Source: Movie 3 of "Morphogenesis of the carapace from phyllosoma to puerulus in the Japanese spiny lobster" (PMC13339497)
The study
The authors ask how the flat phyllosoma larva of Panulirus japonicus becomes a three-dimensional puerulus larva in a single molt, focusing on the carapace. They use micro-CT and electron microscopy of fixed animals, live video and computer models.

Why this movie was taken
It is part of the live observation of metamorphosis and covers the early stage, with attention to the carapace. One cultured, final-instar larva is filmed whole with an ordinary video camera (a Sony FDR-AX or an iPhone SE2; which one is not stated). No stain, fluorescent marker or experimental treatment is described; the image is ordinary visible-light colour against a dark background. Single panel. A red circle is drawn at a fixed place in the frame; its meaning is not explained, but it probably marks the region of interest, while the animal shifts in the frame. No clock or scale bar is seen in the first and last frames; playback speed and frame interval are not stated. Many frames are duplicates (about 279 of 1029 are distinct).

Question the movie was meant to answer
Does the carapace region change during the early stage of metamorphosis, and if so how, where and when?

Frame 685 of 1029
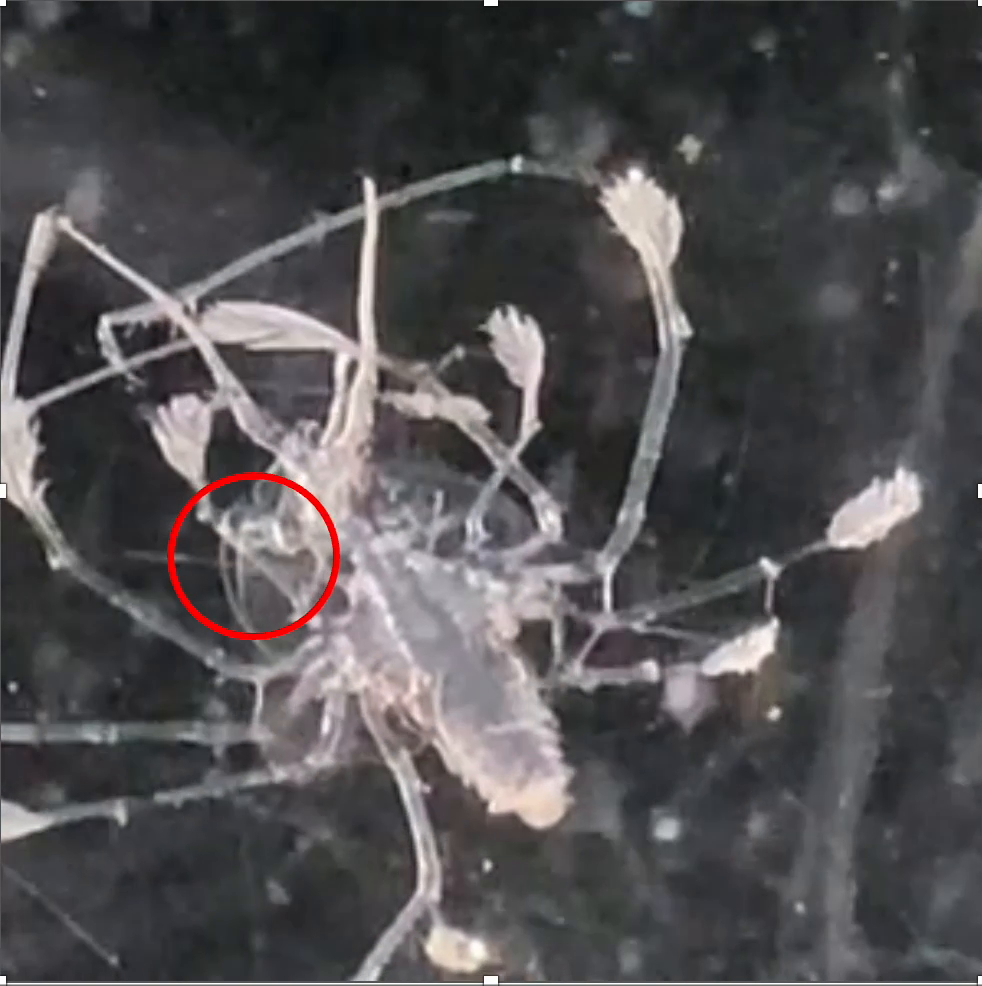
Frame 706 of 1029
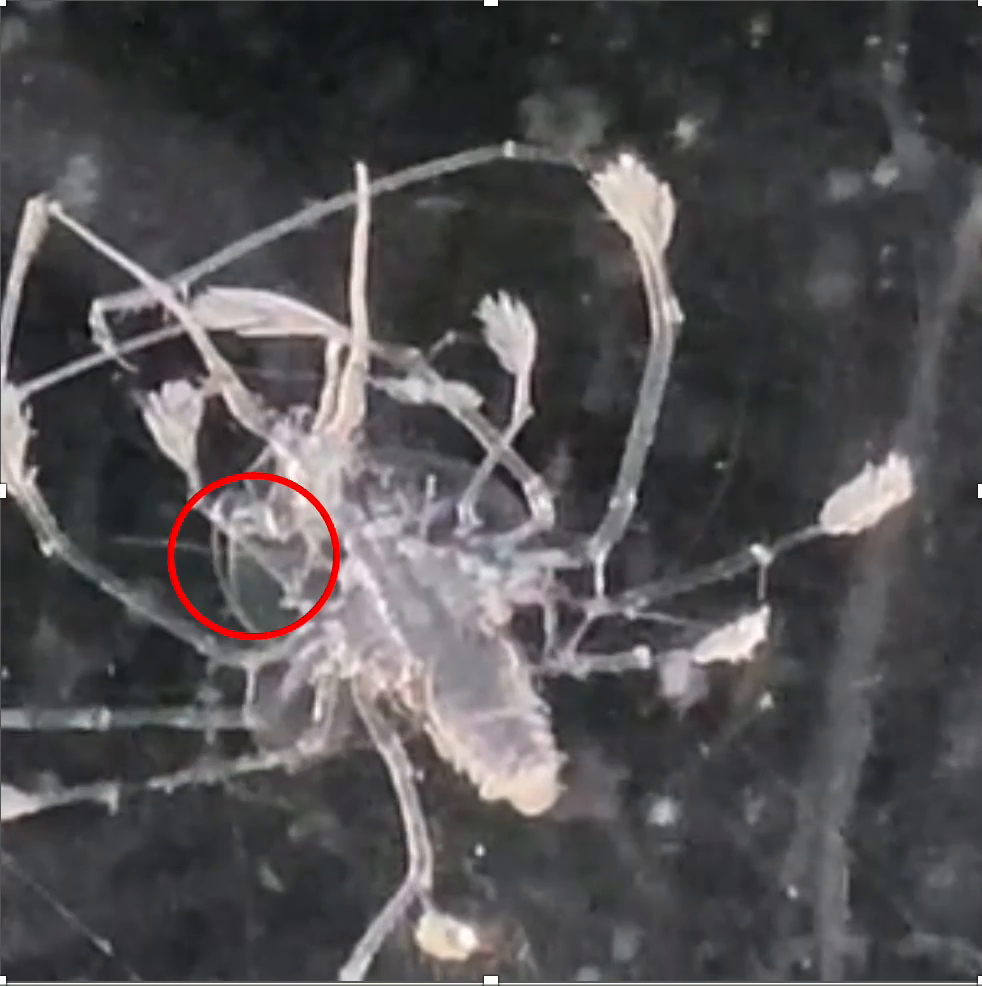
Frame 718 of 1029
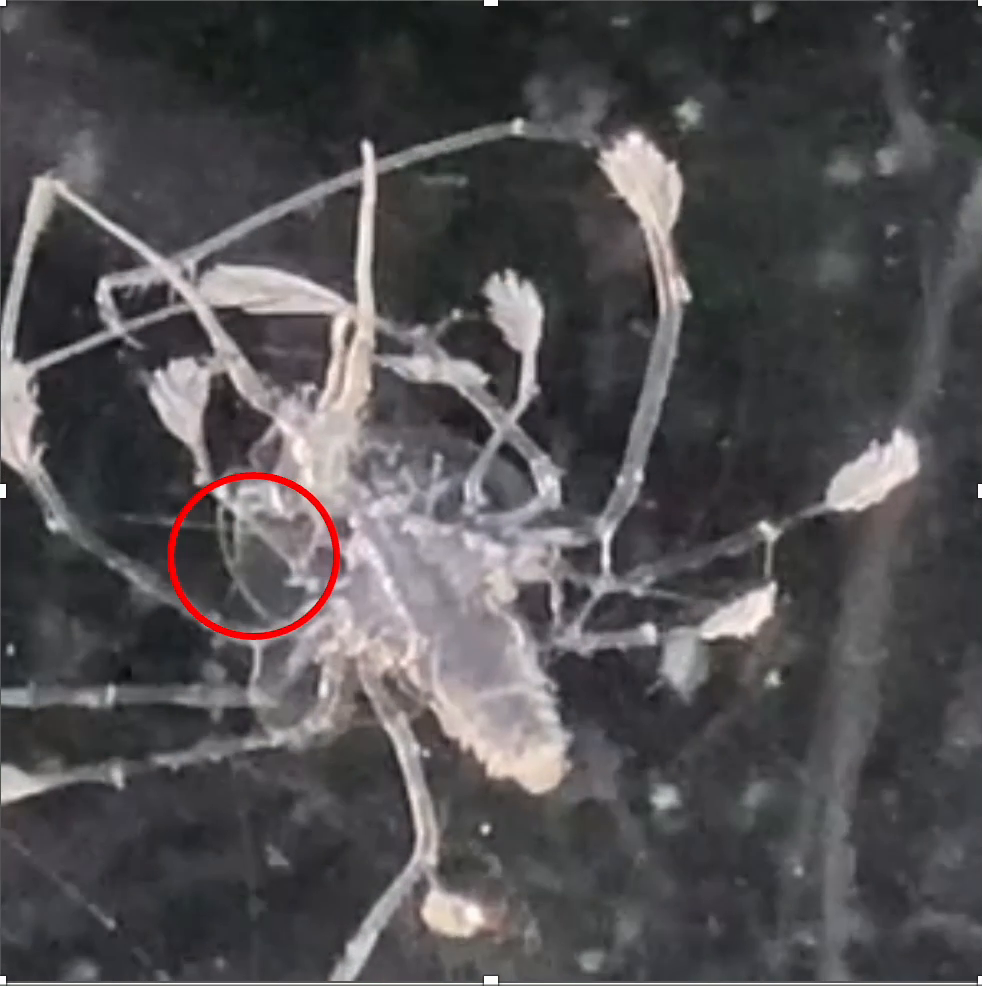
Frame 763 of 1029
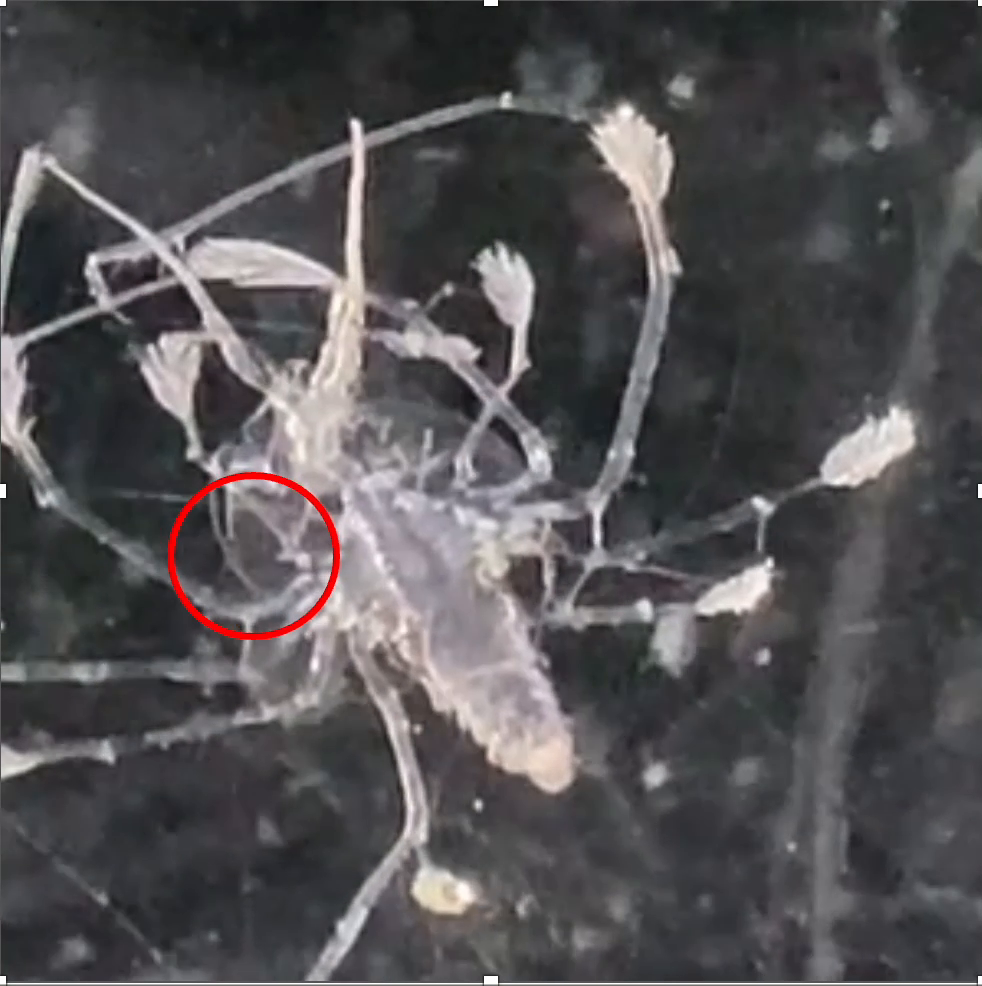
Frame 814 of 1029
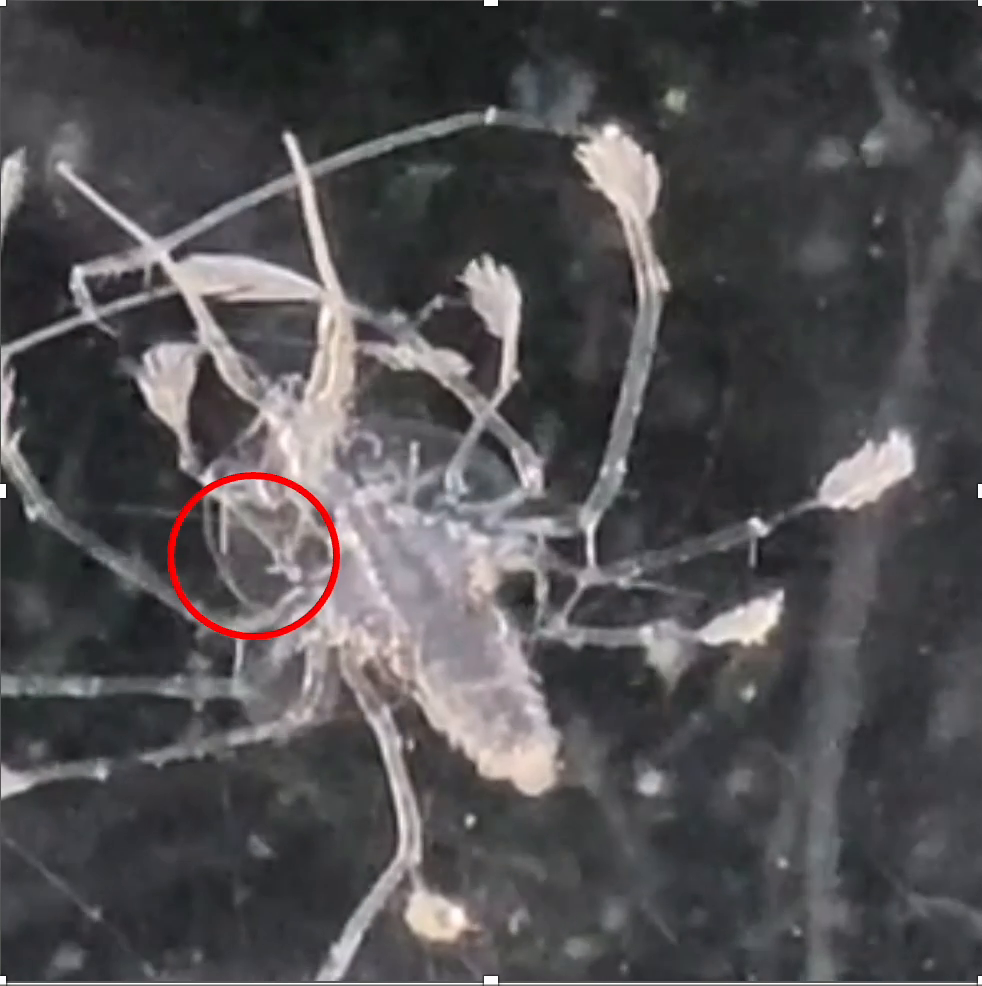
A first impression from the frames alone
The grey sheet behind the oblique edge clears, leaving pale film mainly in a triangular flap. Up to about frame 667 the area inward of the margin lines reads as a continuous grey sheet crossed by the oblique edge. From about 685 to 744 the part behind the oblique edge looks nearly as dark as the water. Pale film remains mostly in a triangle ahead of that edge, pointing at a leg base. The notes follow the thin margin strip, but this area is much larger. If real, tissue could be vacating a broad part of the shield and gathering into a fold, so the oblique edge would be a tissue border and not only a ridge. A viewpoint change in the same interval and flickering tint are serious alternatives.

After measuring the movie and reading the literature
Lobster larva's shield does not suddenly clear
In this one filmed lobster larva, the part of the shield that seemed to turn as dark as water keeps nearly the same brightness before and after the supposed change, and the light and dark pattern is there from the first moving frames.

When a spiny lobster phyllosoma transforms, the living skin of its flat shield pulls away from the old cuticle. The first reader proposed that, between frames 641 and 763, tissue also left a broad part of the shield behind an oblique edge and gathered into a triangular flap. This rests on one animal and one movie, and the event is not there.

Three tests that could not be run come first. No side view, no sections of this animal, and no stage-matched second larva are available, so what the pale and dark areas are made of stays unknown.

The tests that decide the event could be run. I registered the film on a leg fork beside the shield and ignored pixels under the drawn red ring. Behind the edge, brightness is 84.7 before the supposed change (641-667) and 85.1 after it (685-745). In ring-free composites of the whole visible sector, 0 of 1415 pixels lose half their excess over water, and 0 of 109 later sampled frames do. The triangle does not brighten. The dark-behind, pale-ahead pattern is present in 421 of 421 sampled frames, starting at frame 61.

The method does see real clearing. The slit between the two margin lines falls from 77 grey levels above water to 1 as the lines separate. That matches the detachment of epithelium the authors describe for this movie (Fig. 2b,e).

Some numbers run the other way. Relative to pooled water the patch drops 2.8 levels across the step, with an interval that excludes zero. The pooled water rose by almost the same amount, single water patches disagree with each other, and equal drops occur elsewhere in the film. A slow loss of about a fifth of the patch's excess over water also runs through the movie, mostly before the claimed interval and partly reversed at the end. It may be contraction, lighting or position.

Why it looked like a change is inference. The ring stays put while the animal shifts: its rim covers about a quarter of the measured patch until frame 683, and almost none from 685. The patch is then framed whole for the first time. Viewpoint change is not needed, since landmark geometry holds to about 2 pixels until 719.

By eye, Movie 2 still shows pale film as a lobe at a later stage. The paper's four figures and supplement show no broad clearing. Nothing new remains beyond the marginal detachment already in the source paper.

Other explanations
1. Slow partial thinning behind the edge, about 6%. For: about a fifth of the excess over water is lost through the movie, and the nearby margin really detaches. Against: most of the loss precedes frame 641, part returns, the triangle does not gain and the edge hardly moves. Lighting or position could give the same slope. 
2. Rapid clearing with gathering into a fold, as proposed, under 1%. Against: 0 of 1415 pixels and 0 of 109 frames. 
3. Viewpoint change, under 3%. Against: geometry constant to about 2 px through 719, and no brightness step to explain. 
4. Tint flicker: cannot create a measured step, since there is none; it may add to the impression. Colour medians before 685 are contaminated by the ring in that test, so tint was not cleanly measured.

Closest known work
Nearest: PMC13339497 (source paper, opened): epithelium detaches at the shield margin, contracts and bends locally. Same region and film; it does not claim that a broad area is vacated. Nothing new is left once the claimed clearing is gone. 
PMC4550925 (opened at passages): in Sagmariasus verreauxi the digestive glands retract from the cephalic shield edges over hours to days before the molt; a tissue leaves a transparent shield, but another tissue and timescale. 
PMC6391395 (not opened, search abstract only): larval cuticle organisation in S. verreauxi.

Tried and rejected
A single water patch as reference was unsteady because the ring and debris cross it; pooled patches also drift. Step plus linear trend on 501-851: step -1.5, slope -1.5 per 100 frames. Kymographs for edge movement or triangle growth: none at 667-685. Ring-removed composites and a difference map for a broad or patchy loss that small discs could miss: none. Colour test spoiled by ring overlap. Literature searches found no report of such clearing.

